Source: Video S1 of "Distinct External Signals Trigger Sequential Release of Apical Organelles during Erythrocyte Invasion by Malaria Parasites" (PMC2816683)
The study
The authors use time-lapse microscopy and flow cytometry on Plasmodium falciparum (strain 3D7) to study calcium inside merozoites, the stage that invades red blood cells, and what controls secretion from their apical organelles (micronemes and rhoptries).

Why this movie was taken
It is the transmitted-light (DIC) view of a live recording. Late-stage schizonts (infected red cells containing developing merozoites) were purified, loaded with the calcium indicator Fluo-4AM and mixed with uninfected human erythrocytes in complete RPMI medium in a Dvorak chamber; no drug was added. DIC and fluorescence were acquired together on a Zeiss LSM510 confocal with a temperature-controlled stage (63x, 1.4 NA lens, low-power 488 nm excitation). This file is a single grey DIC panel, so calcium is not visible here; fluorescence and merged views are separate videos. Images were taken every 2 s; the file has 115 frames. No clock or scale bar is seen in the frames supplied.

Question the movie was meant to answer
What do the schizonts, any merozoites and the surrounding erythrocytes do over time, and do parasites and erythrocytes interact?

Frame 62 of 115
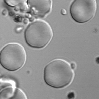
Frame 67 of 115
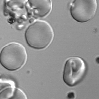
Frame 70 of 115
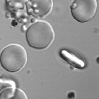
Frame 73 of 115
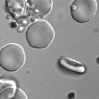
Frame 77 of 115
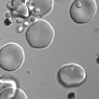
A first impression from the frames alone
One host responds in two separate phases: violent folding with recovery, then sustained crenation about a minute later. Seen: the host is nearly round at 62, folded at 66-69, edge-on at 70-73, and back to a nearly smooth disc by 84-92 with the parasite in a rim notch. Spikes then form over 98-108 and persist to 115. Established: deformation before entry and echinocytosis after it are known in P. falciparum invasion. Inference: the full recovery between phases suggests different causes, adhesion and parasite force first, then altered membrane or volume. Entry probably falls in the interval, but no moving junction is resolved.

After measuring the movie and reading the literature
Red cell buckles, nearly recovers, then turns spiky
One red blood cell touched by a malaria parasite buckles and flips, smooths out almost but not quite to its old size, and about a minute after the buckling began turns spiky, which matches the known sequence of malaria invasion.

What is not tested comes first. This is one host in one recording, seen in a single DIC plane. Cause, completed entry and host volume cannot be established from it, and an attempt to separate tilt from shrinkage failed.

What is seen, in 1 of 1 host that can be followed: a merozoite sits on the lower erythrocyte from about frame 50 to 65 while the host stays a smooth disc. Between frames 65 and 66 the host buckles. Creases cross its face at 67-68; it turns edge-on at 70-73 and comes back face-up with the parasite near the upper rim. Bending is real, but tumbling is mixed in. Interior contrast rises from 12 to about 70 and returns to 13-16 by frames 82-96. The rim becomes angular at 97-101, clear spikes appear at 102 and last to the end. Fold onset to first clear spikes is 72 s.

The first reader's 'full recovery' does not hold. The disc is about 8% narrower at 82-92 than at 58-65, while the centre cell changes by about 1%. Two outline methods, in the frames where they do not leak, give 11-12% less area. A notch with the parasite persists. Its axis ratio is no lower than before, which speaks weakly against tilt.

The sequence is the known one. Published 3D7 films give deformation, rest, 10-11 s entry, then echinocytosis 31-38 s later on average. Here 40-45 s separate the end of buckling from the first angular rim, with entry unresolved. One mismatch: contact before buckling lasts 24-32 s, longer than the published mean of 9-13 s for the whole pre-invasion stage. The centre and left cells stay smooth (2 of 2), and an upper-right cell carrying a merozoite neither folds nor crenates, which argues against a chamber effect.

Separate causes for the two phases are an inference here. Others have shown it: blocking parasite actin or its motor removes deformation and leaves echinocytosis, and removing external calcium leaves deformation and stops echinocytosis.

The source paper uses this film for merozoite calcium and states that this merozoite invaded. Fig 1 shows the notched and the spiky host but skips the folding; the Results do not describe host shape. Figs S1 and S2 add nothing on it. Videos S2 and S3 are the same recording, so there is no independent replicate.

Verdict: a real sequence, already explained by known biology. The only residue, incomplete recovery before spiking in one cell, is too thin to claim.

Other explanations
1. Stalled or incomplete entry with echinocytosis (10-15%). For: persistent rim notch; parasite last seen at the edge. Against: the authors call it complete. Echinocytosis without entry is known. Not excluded by DIC.
2. Folding is only tilt or tumbling (about 5%). For: the cell does go edge-on and drifts. Against: creases in 67-68, abrupt onset in a cell with an attached merozoite, neighbours stay flat. Tumbling clearly contributes in 70-73.
3. Crenation from chamber, heat or light (about 5%). Against: centre and left cells smooth to 115 (2 of 2), centre diameter constant.
4. One continuous process rather than two (about 15%, overlaps the main account). For: the smooth interval is already smaller and notched. Against: interior SD falls near baseline (13-16 vs 12) for about 15 frames before rising.
5. For the smaller disc: residual tilt rather than shrinkage. Against, weakly: axis ratio 0.965±0.022 at 93-96 vs 0.945±0.022 at 21-48, not more elongated as tilt would usually give. The direct test failed, so undecided.

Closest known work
- PMC4344246 (Weiss 2015; passages opened), the nearest: same species, includes 3D7; contact, deformation and resting, internalisation, delay, echinocytosis, all timed; the phases are separated by inhibitors. Differs: many events with perturbations; here one host, unperturbed.
- PMC7644091 (Blake 2020; passages opened): five timed intervals including pauses before and after internalisation, before echinocytosis; describes shrinking with spicules; echinocytosis persists when motor loss blocks deformation.
- PMC3515438 (P. yoelii 2012, with P. falciparum 3D7; passages opened): same three phases; echinocytosis 30-70 s after internalisation.
- Gilson & Crabb 2009 and Dvorak 1975 are cited in these as the original descriptions; not opened.
Left as new: at most, the disc being 8% narrower before spikes in one cell; I did not find that measurement in the passages read, but I did not read these papers in full.

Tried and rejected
- Threshold outline merged host and debris; replaced by debris masking and rim-to-rim diameter.
- Fixed-centre control diameter (24.1 falling to 22.4 px) is invalid because that cell drifts; the tracked version is flat.
- Polar contour cuts into the host at 82-88; only 93-97 used as a rough second estimate.
- All-angle width to separate tilt from shrinkage: tracking failed, result not used.
- Upper-left hosts as replicates: too cropped and crowded.
- Host calcium as cause of crenation: host not dye-loaded.
- Two further searches gave no closer paper by title and opening.

